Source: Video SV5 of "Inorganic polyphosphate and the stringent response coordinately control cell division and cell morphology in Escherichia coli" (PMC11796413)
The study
The authors delete genes for making two stress-related molecules, polyP (made by PPK) and the alarmone (p)ppGpp (made by RelA and SpoT), singly and together, and examine growth, cell shape and cell division under non-stress conditions.

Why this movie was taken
It is part of the description of division in the mutants. The strain is a ppk relA double mutant (MJG2403): it lacks PPK and RelA, but still has SpoT, the other (p)ppGpp synthetase. Live cells grow on a rich LB agarose pad at 37°C. Grey is transmitted light; green is GFP fused to FtsZ, the protein that forms the division ring (Z-ring), expressed from an extra chromosomal copy induced with 1 mM IPTG. Confocal time-lapse, single merged panel. The printed clock runs from 00:00 to 03:00, read as hours:minutes; 37 frames, so about 5 min apart. Scale bar 5 µm.

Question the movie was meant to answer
Where along the cells does FtsZ gather over time in this mutant, and how do the cells grow and divide?

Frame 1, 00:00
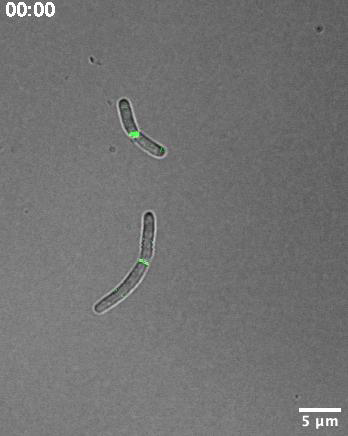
Escherichia coli divides by assembling the tubulin-like protein FtsZ into a ring beneath the inner membrane, where it organizes the enzymes that build the septum. In wild-type cells, the Min system keeps FtsZ away from the poles and nucleoid occlusion keeps it off the chromosomes, so the ring forms at midcell once per cycle. (p)ppGpp normally tunes growth to nutrient supply; without PPK and RelA, these cells lack PPK-made polyP and rely on SpoT alone for (p)ppGpp. The movie tests whether they still place Z-rings correctly and turn them into divisions as they grow on rich medium.

Both cells, or still-joined daughter pairs, are already committed to a division site. The upper one, about 8 µm long, has a dense FtsZ band near its middle, exactly where its body bends, which suggests septation is advanced and the two halves are beginning to hinge. A weaker FtsZ patch sits at one pole, perhaps a remnant of an earlier division or a misplaced assembly. The lower one is longer, roughly 13–14 µm, and its thinner band lies somewhat off-centre, leaving unequal arms. One frame cannot show whether either septum has closed, and the extra FtsZ-GFP copy could itself affect ring formation.

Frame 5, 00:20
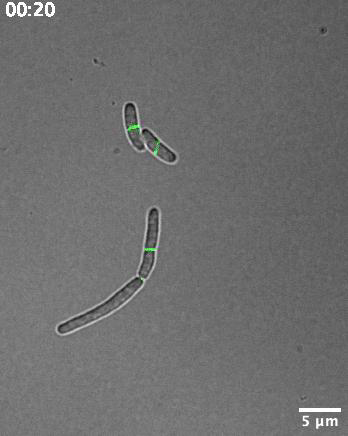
The upper cell has finished dividing, and its daughters have already set up their next division sites. As its septum closed over the first 10 minutes, FtsZ left the old site, spread as patches through both halves, then gathered near each midcell. By 00:20 the daughters have slipped past each other; one carries a compact ring and the other a looser, oblique band. This probably reflects disassembly and reuse of FtsZ, with Min helping to select midcell. The polar patch noted earlier proved transient, fitting mobile FtsZ better than a fixed remnant or misplaced ring.

The lower cell's original ring has shrunk to a dot at a deep constriction, so closure is nearly complete. Its shorter arm began a new ring before the old one faded, now only slightly off its centre. The longer arm held faint FtsZ patches near its middle at 00:00 and 00:05, but they faded by 00:10, and at about 12 µm it has no ring. It seems to have begun an assembly that did not mature; in other E. coli filaments, rings also form and dissolve without dividing the cell (PMC9233674). Both arms lengthened by roughly 40%, showing that elongation continues during septation.

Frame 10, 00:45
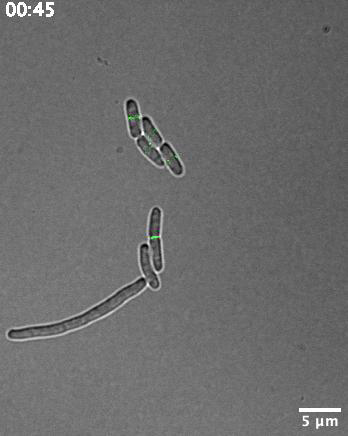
Short cells keep recycling FtsZ through rapid divisions, while the longest cell only elongates. Both upper daughters contract their midcell rings and divide, one by about 00:35 and the other by 00:45, roughly 25 to 35 minutes after their own birth. FtsZ then scatters as patches in the four progeny, and one already has a loose midcell band, so placement and septation work in this lineage despite the missing PPK and RelA.

In the lower group, the old septum loses its FtsZ dot, and the shorter arm's ring closes by 00:35. Its off-centre position leaves daughters of about 6 and 4.5 µm. The longer one immediately builds a near-midcell ring, which strengthens; the shorter one has none, perhaps because it must grow first.

The filament grows from about 12 to 18 µm without a visible ring or constriction. Its growth is thus uncoupled from division; failed Z-ring assembly or too little FtsZ are possible causes, though weak reporter expression could hide a ring that has not constricted.

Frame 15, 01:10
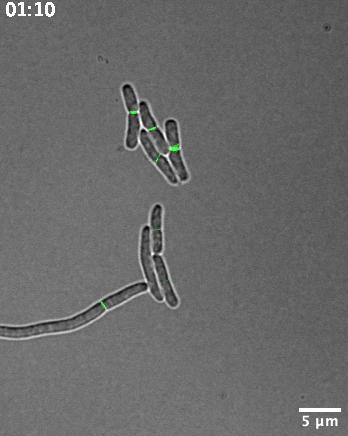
The filament has begun assembling a division ring, so its earlier failure was a delay rather than a permanent loss of FtsZ assembly. A faint FtsZ spot at 01:00 becomes a narrow band by 01:10, about 5.5 µm from the pole made by its last division, without clear constriction. Its far end has grown out of view, but the site is clearly not midcell. In other E. coli filaments, Min minima and gaps between nucleoids can permit such sites about one cell length from a pole; that probably applies here.

In the upper lineage, all four cells condense scattered FtsZ into near-midcell rings while growing from about 4.5 to 7–8 µm. The outermost cell is furthest along, its ring shrinking as the body bends there.

The lower ringed cell divides by 00:55, and only one daughter begins a faint new ring. The shorter sister reaches nearly 9 µm without one, weakening the idea that it merely needed to grow; delayed assembly or weak reporter expression remains possible.

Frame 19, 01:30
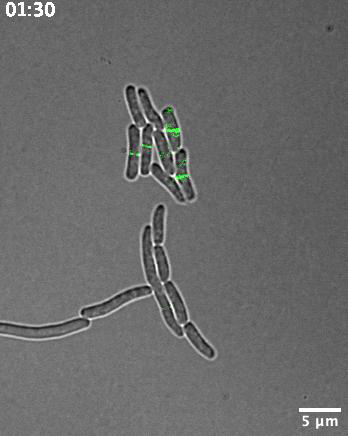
The filament completes its delayed division quickly, so septation itself works once FtsZ has assembled. Its ring contracts to a dot by 01:15, loses visible FtsZ by 01:20, and by 01:30 the ends have slipped apart. The short daughter has grown from about 5.5 to 9 µm, while the long part remains ringless where visible.

All four upper cells divide by about 01:25, the outermost first. Both daughters of the cell with the most FtsZ-GFP, on the opposite flank, rapidly rebuild midcell rings while keeping extra FtsZ patches, but in each of the other pairs only one daughter shows a new ring or patches. Uneven inheritance or expression of the reporter could explain this, as could unequal readiness to divide.

In the lower group, the faintly ringed cell divides, and its initially ringless sister assembles and closes a near-midcell ring between 01:15 and 01:30. Reporter brightness therefore does not predict division; untagged FtsZ probably contributes. The neighbouring long cell reaches roughly 13 µm with at most a faint FtsZ spot, becoming another short filament.

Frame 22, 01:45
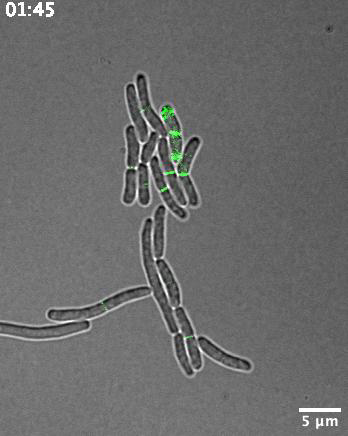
Sister cells differ mostly in when they assemble FtsZ. In the upper group, a sister with no clear ring at 01:30 and its patchy partner both have near-midcell rings by 01:35, which then sharpen, while another lagging sister shows a faint band by 01:45. The two cells whose rings were ahead divide by 01:45, and one new daughter already shows faint midcell FtsZ. One outermost cell constricts and hinges at its ring. In its brighter sister, FtsZ builds up at both poles while the midcell band narrows without clear constriction. Excess FtsZ-GFP overwhelming Min is one possible cause.

In the lower group, the near-filament's faint spot becomes a band by 01:35 and a completed division by 01:40, cutting off a roughly 5 µm daughter from a 14 µm one. Off-centre septation thus recurs and keeps one arm long. The filament's short daughter reaches about 12.5 µm before a faint, near-central ring appears, so elongation still outpaces ring assembly there.

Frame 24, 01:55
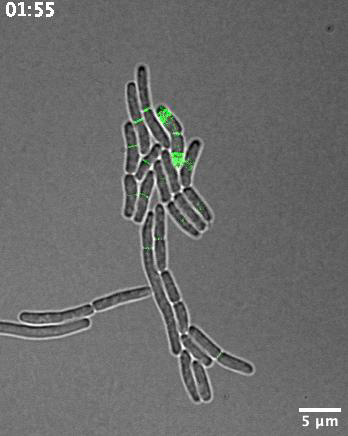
Division now runs quickly wherever a ring has matured. In the upper group, three ringed cells, including the hinged outermost one, contract their bands by 01:50 and divide by 01:55. FtsZ leaves the septa, and several daughters carry scattered patches. The lagging cells catch up: both long outer cells and the four newborns beside them assemble near-midcell rings, supporting staggered timing over lost ability.

In the brightest cell, FtsZ fills both poles, one as a sharp-edged cap, while the midcell band thins and the cell bends there. The poles do not constrict, so this FtsZ is probably aggregated or lacks working septal partners; it has not prevented a midcell ring.

The filament's 12.5 µm daughter divides into cells of roughly 9 and 7 µm. In the lower group, one cell goes from faint ring to division within about 5–10 minutes, and its already ringed neighbour also divides. The 14 µm cell reaches about 17 µm and starts a faint ring only 4–5 µm from one pole, again off-centre; the long filament remains ringless where visible.

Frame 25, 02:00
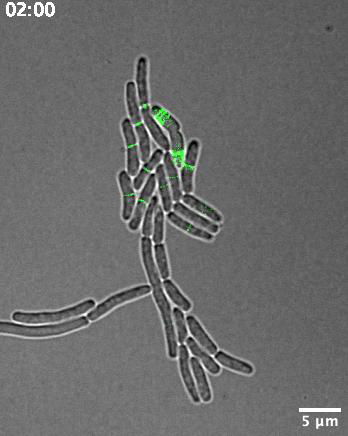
Faint rings complete division as fast as bright ones, again showing that reporter intensity is a poor guide to septation. In the lower group, the 17 µm cell divides at the site that carried only a faint ring at 01:55, releasing a daughter of about 4.5 µm and keeping an arm of about 14 µm. Its faintly ringed neighbour and the ringed outer cell also separate. This second cut near one pole preserves the long arm, which has no visible ring.

In the upper group, the outermost cell's ring contracts to spots at a constriction, and in the cell beside the brightest one scattered FtsZ condenses into a ring. Two inner cells form faint midcell bands.

The brightest cell loses its midcell band, yet no boundary crosses its body; only a notch on one side marks the site, and the cell keeps lengthening to nearly 9 µm. Its ring has probably come apart before closing the septum, perhaps because FtsZ shifted toward the poles. One polar mass thins at the tip while remaining dense farther in, suggesting that some of this FtsZ can still rearrange and is not wholly a fixed aggregate.

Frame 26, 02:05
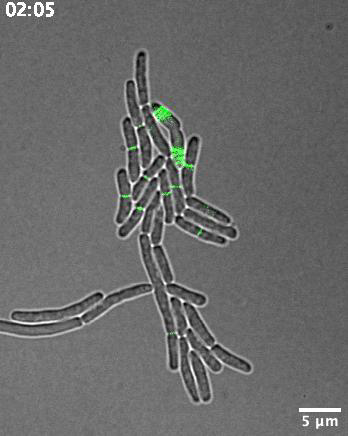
The long arm in the lower group starts a new off-centre ring almost as soon as it is free of its last daughter. It was ringless at 02:00, but now, at roughly 16 µm, it carries a faint FtsZ band about 4–4.5 µm from one pole, apparently the end opposite the previous cut. Rings again form about one short cell length from a pole, so this arm is being trimmed from its ends. A local Min minimum or nucleoid gap there could explain it.

In the upper group, the outermost cell loses FtsZ from its constriction and appears divided. Its neighbour's strong ring shrinks to faint dots within five minutes, so closure is nearly complete. Two inner cells sharpen their faint bands, and one outer cell gathers loose FtsZ into a narrow ring, while a nearby cell still has only scattered patches.

The brightest cell keeps both FtsZ masses. One is now a dense band set back from an FtsZ-poor tip, consistent with continued rearrangement.

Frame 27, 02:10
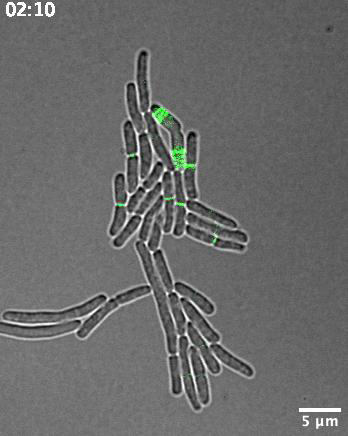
The long arm in the lower group divides at its newest off-centre ring, going from a faint FtsZ band to a closed septum within about five minutes. It sheds a roughly 4.5 µm cell and keeps about 14 µm, so cutting near a pole again returns it to almost its starting length. The filament's 7 µm descendant has grown to about 11 µm and pinches into parts of about 6 and 4.5 µm with no FtsZ-GFP visible beforehand. Its untagged FtsZ probably formed a ring, although a brief, weak GFP ring could fall between frames. Its sister, 9 µm at birth, has reached about 13 µm without a ring or a constriction.

In the upper group, cells with small or compact FtsZ signals at their septa lose them and appear separated. Other midcell rings sharpen, one at a visible constriction. Two lower-group cells begin faint central bands.

The brightest cell retains both FtsZ masses, and its body remains continuous past the one-sided notch, so its earlier midcell ring has still not led to division.

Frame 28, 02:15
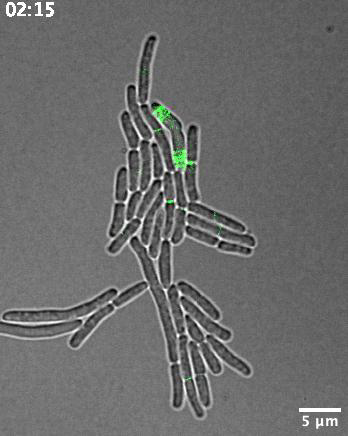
Several divisions finish within this five-minute interval, so septation still works well across most of the colony despite the missing PPK and RelA. In the upper group, four cells that carried compact FtsZ rings at 02:10 lose them, or nearly so, and appear divided; one pair has slipped out of line. Two others are a step behind: the cell beside the brightest one and an inner cell draw their rings into shorter, denser marks, as expected during constriction. Neighbours are only starting, with two outer cells sharpening faint midcell bands and a previously ringless cell gaining a faint, somewhat off-centre one.

In the lower group, the two faint rings diverge: one cell appears divided and loses its signal, while its neighbour's ring strengthens. The long arm grows to about 15 µm and shows no replacement ring yet, so rapid ring rebuilding after each cut is not automatic.

The brightest cell keeps both FtsZ masses without a new midcell ring, fitting a persistent imbalance in FtsZ localization rather than a colony-wide defect.

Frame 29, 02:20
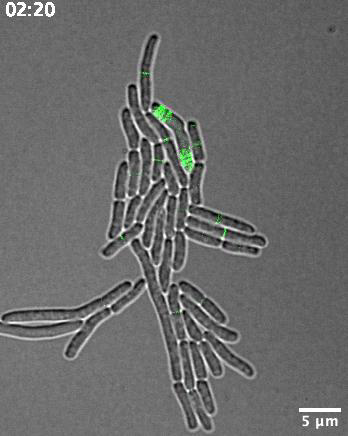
The two cells that were already constricting finish first: the one beside the brightest cell and the inner one lose their dense FtsZ marks, and their daughters now look separate. One daughter beside the brightest cell already carries a faint FtsZ band and a small polar patch, as expected if released FtsZ is quickly reused. Other cells progress behind them. The outermost cell's faint signal becomes a defined near-midcell band, and one of the two fanned-out cells draws its ring into a dense narrow line while its neighbour's stays loose. An inner cell gains a thin ring within five minutes.

In the lower group, the strengthened ring has gone and its cell appears divided, while another cell starts a faint ring. The long arm grows to roughly 17 µm still without one, so elongation again outpaces FtsZ assembly.

The brightest cell keeps both FtsZ masses, and its body is still continuous 20 minutes after the midcell band was lost, supporting an abandoned septation rather than a slow one.

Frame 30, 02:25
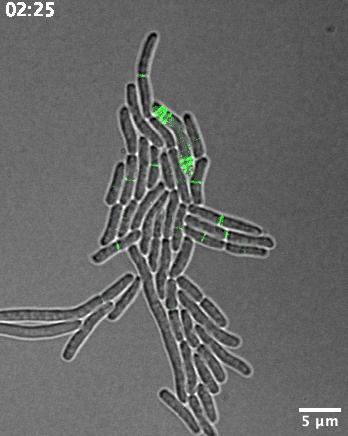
The colony is in a burst of Z-ring assembly, with many cells condensing loose FtsZ into narrow bands within five minutes. Just below the brightest cell, a ringless cell builds a sharp near-midcell ring, while its sister, which had FtsZ first, still shows only a faint band and has lost its polar patch. An early start therefore does not guarantee the first mature ring. The outermost cell, the upper fanned-out cell and a cell at the group's lower edge tighten existing FtsZ, and the third fanned-out row gains a new ring.

The thinly banded cell beside the brightest one loses its ring and divides. In the lower group, the faintly ringed cell closes too, leaving only a trace at its new pole.

The long arm reaches about 19 µm, still ringless, so this pause now exceeds its earlier ones. The brightest cell keeps both masses, with diffuse FtsZ between them but no ring, perhaps because too little FtsZ organizes at midcell.

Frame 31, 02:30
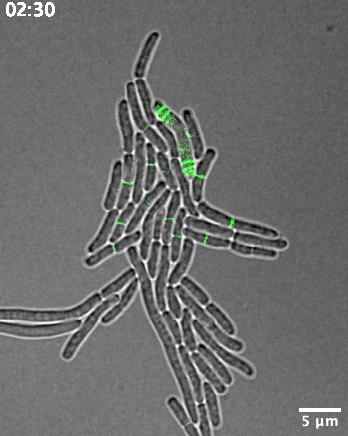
Division and ring assembly continue side by side, so the colony remains asynchronous. The outermost cell closes its midcell septum: its ring is gone, its daughters hinge apart, and the tip daughter carries only faint scattered FtsZ. The second fanned-out row also divides, while the row above keeps a dense ring and the one below condenses its loose band. At the upper group's lower edge, another cell draws its ring in at a visible notch. Two previously ringless inner cells gain narrow bands within five minutes, suggesting rapid clustering of FtsZ filaments.

In the brightest cell, each FtsZ mass now resolves into several transverse bands, with no midcell ring. This weakens the aggregate idea: excess FtsZ is probably forming stacked rings or a coil. None visibly constricts, perhaps because septal partners are limiting.

The long arm in the lower group reaches roughly 22 µm, still without a visible ring. The filament's longer descendant, last measurable at about 17 µm, now divides too, cutting off a daughter of about 5 µm from one end with no FtsZ-GFP visible. Off-centre division is therefore not peculiar to the arm.

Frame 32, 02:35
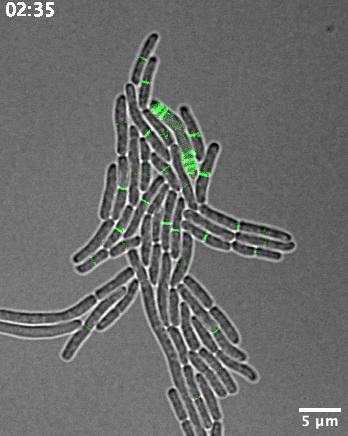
FtsZ is being turned over quickly, with divisions releasing it and new rings forming within a single five-minute interval. The outermost pair, which separated at 02:30, has slipped side by side, and both sisters already carry near-midcell rings. At the upper group's lower edge, the notched cell divides, and its daughters hold only loose FtsZ. One inner cell, whose thin ring first appeared at 02:20, has lost it and pinched in two, so its ring was visible for only about 10–15 minutes.

Elsewhere, cells that held diffuse FtsZ condense it into single bands near midcell, including the outer cell beside the brightest one. The upper fanned-out row draws its ring into a short mark at a constriction.

In the brightest cell, the transverse bands become more distinct, particularly in the lower mass, strengthening the idea of stacked rings or a coil. None constricts visibly. The lower group's long arm still has no ring that can be clearly assigned to it.

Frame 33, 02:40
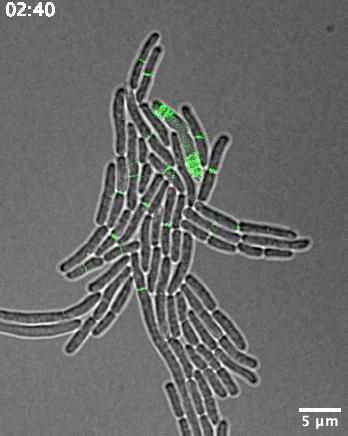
The lower group's long arm appears to end its roughly 30-minute pause. A narrow FtsZ ring now lies about 4.5 µm from its upper pole, again about one short cell length from an end. Crowding makes its outline hard to follow, but this supports recurrent near-pole placement rather than lost assembly.

At the upper group's lower edge, the two daughters born by 02:35 condense their loose FtsZ into narrow near-midcell rings, probably as filaments align and bundle at a Min-permissive site. A ringless inner cell gains a band too. Of two neighbouring inner cells with rings at 02:35, one has lost its FtsZ and divided, while the other keeps a compact ring. The lower fanned-out row draws its ring into a deep notch.

In the brightest cell, the lower mass's stripes blur into a dense mesh, weakening the case for stable stacked rings. Its filaments may be rearranging, although a focus change could also blur stripes. Neither mass visibly constricts.

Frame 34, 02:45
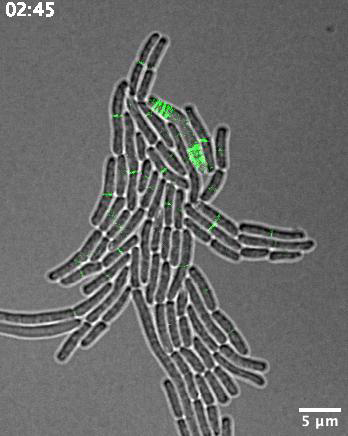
The lower group's long arm finishes its delayed division quickly. The ring about 4.5 µm from its upper pole is gone, and a separate cell of about that length now lies above the boundary. The arm's roughly 30-minute pause therefore delayed ring assembly; once assembled, the ring closed within about five minutes.

Other mature rings also close. The brighter of the outermost sisters divides, while the other holds FtsZ at a constriction. The outer cell beside the brightest one splits and hinges, and both daughters already show loose FtsZ near midcell, as expected from rapid reuse. The lower fanned-out row divides, while the two rows above condense near-midcell bands. Along the group's outer flank, one ringless cell gains a sharp band and another sharpens a faint one.

In the brightest cell, the upper mass again shows distinct transverse stripes, while the lower stays mesh-like. This supports a banded or coiled FtsZ assembly that keeps rearranging, still without visible constriction.

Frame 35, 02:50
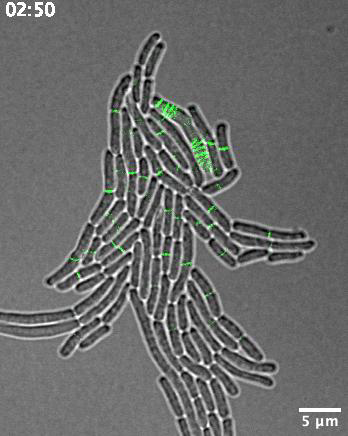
FtsZ released by recent divisions is condensing again across the colony, but sisters do so at different speeds. Of the two outer daughters beside the brightest cell, both with loose FtsZ at 02:45, one now has a sharp midcell ring while the other keeps only a patch. A central cell with no clear ring gains a narrow band within five minutes, and the fanned-out rows show compact or newly gathered midcell FtsZ, including the lowest row's recent daughters.

Older rings are closing. The remaining outermost sister loses FtsZ from its constriction and divides, leaving four cells without clear rings. On the outer flank, one cell bends at its bright, compact band, so septation there is probably advanced. The filament's long descendant is cut a second time, at a faint ring seen at 02:45 about 5.5 µm from its pole.

In the brightest cell, the lower mass regains transverse stripes, while the upper becomes partly mesh-like behind bands near its tip. This swap fits a rearranging banded or coiled assembly, though focus could contribute; neither mass constricts. The lower group's long arm shows no clear replacement ring.

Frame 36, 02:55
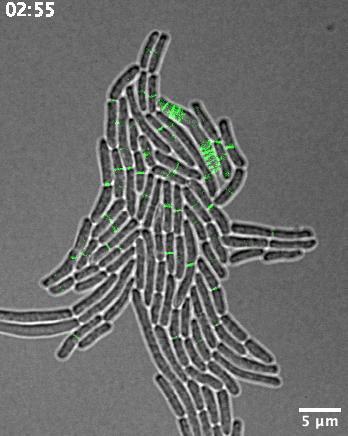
FtsZ is leaving mature septa and regathering in the daughters within this single interval. The outer-flank cell's ring has become a compact mark at a deep notch, so closure is nearly complete. A cell in the upper fanned-out row likewise holds a compact mark where its body bends, whereas the outer daughter beside the brightest cell still has the full-width ring it built by 02:50. A ringed neighbour has already lost its band and divided. A central pair has also parted, and both daughters now hold patchy FtsZ, probably released from the compact mark between them.

Three of the four ringless outermost cells gather loose or band-like FtsZ about five minutes after the last of these divisions. In the interior, one faint band and one loose band sharpen into narrow rings.

Beside the brightest cell, one cell's ring shortens at a bend while patches appear in its lower half, perhaps as FtsZ redistributes before septation ends. The brightest cell's upper mass is again clearly striped, extending the rearrangement without visible constriction.

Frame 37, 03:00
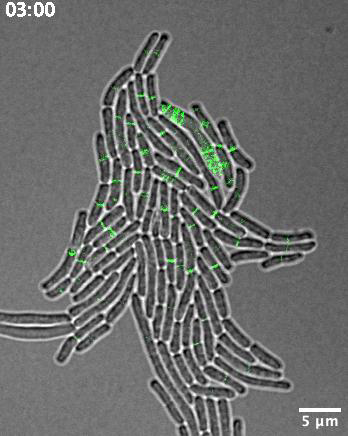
Division and reassembly stay tightly coupled to the movie's end. The notched outer-flank cell finishes septation, and within five minutes both daughters carry near-midcell FtsZ, one already as a defined ring, as expected if FtsZ freed from the septum is quickly reused. An inner cell also divides. All four outermost cells now hold midcell FtsZ: two have tightened it into rings, while the tip pair remain loose. Several inner cells condense patches or gain new bands. The lower group's long arm shows faint FtsZ patches about 5.5 µm from its upper pole, perhaps its next off-centre site.

The cell beside the brightest one keeps its ring as FtsZ appears in its upper half too, supporting redistribution before closure. The brightest cell's upper mass stays striped, while its lower mass becomes granular and spreads. Still undivided, it has reached only about 12.5 µm, from nearly 9 µm at 02:00, so its elongation is slow as well. A narrow ring just beyond it probably belongs to a slender neighbour.

Overall, this mutant mostly places rings near midcell and divides repeatedly. Delayed, off-centre rings keep a few cells long, and the polar FtsZ masses mark one exceptional cell, possibly through excess reporter.

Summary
*E. coli* gathers FtsZ into a ring that directs septum building, then releases and reuses it. At 00:00 both starting cells, lacking PPK and RelA, already carried a ring. The upper lineage divided by 00:10, 00:45 and 01:25. Each time, FtsZ scattered and regathered, usually near midcell, though sisters often differed in timing. Visible rings there often lasted about 15–30 minutes, whereas the fainter lower-group rings often closed within 5–15. By 03:00 two cells had become a crowded colony still assembling rings and dividing.

The lower lineage was less even. One arm lost a faint central assembly by 00:10, grew from 12 to 18 µm without a visible ring between 00:20 and 00:45, then divided off-centre by 01:20. Another long cell divided near a pole by 01:40, 02:00, 02:10 and 02:45, staying long between cuts. Its elongation continued during a roughly 30-minute pause, from 14 to 22 µm in the first 20 minutes, so growth and division were loosely coupled there. A long descendant of the first arm also shed end daughters by 02:30 and 02:50.

One bright cell lost its midcell ring around 02:00 without completing a septum and kept two large FtsZ masses. It did not divide and lengthened slowly, from about 5.6 µm at 01:30 to 12.5 µm at 03:00.

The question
FtsZ mostly gathers as one ring near midcell, and most short cells elongate, divide and rebuild rings repeatedly (01:45, 02:35, 03:00). A minority elongate into filaments, with late rings about one short cell length from a pole (01:10, 01:35–02:05, 02:40). One cell holds FtsZ near both ends (01:45–03:00). The movie answers where rings form and how these lineages divide clearly, but what the mutations cause only partly. It includes no wild-type or single-mutant comparison, follows two founders, and adds induced FtsZ-GFP. The paper's companion wild-type FtsZ-GFP movie on LB shows no comparable filaments or polar masses, but it is one field at 10-minute intervals with shifting focus. Weak reporter signal that the display cuts off, five-minute gaps, late crowding and cells leaving view also hide some rings and divisions.

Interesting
1. The lower group's long cell repeatedly shed daughters of about 4.5–5 µm, and a second long cell did much the same. Uropathogenic *E. coli* filaments reverting to rods also divide mostly toward their ends, pinching off cells averaging 4.7–5.1 µm (PMC9233674), so this spacing may belong to filaments generally rather than to these mutations. Min minima or nucleoid gaps near the ends could set it. I am fairly sure of the pattern, but not its cause; imaging MinD and nucleoids together, in parallel with wild-type filaments, would test it.

2. The brightest cell's FtsZ masses, about half or more of the visible reporter signal, alternated between stripes and mesh (02:30–03:00) after its midcell ring was lost. They could be coils or stacked rings lacking septal partners, promoted by excess FtsZ, and may have drawn FtsZ from midcell. The rearrangement is likely real, though focus may contribute. Photobleaching, z-stacks, IPTG titration and tagged FtsN would help.

3. Some cells divided with little or no visible FtsZ-GFP, notably by 02:10 and 02:30, while the brightest cell did not divide. Untagged FtsZ probably built those rings, and reporter dose may influence division. Confidence is moderate, because brief rings could fall between frames. Tagging ZapA, imaging faster and measuring FtsZ per cell would test this.

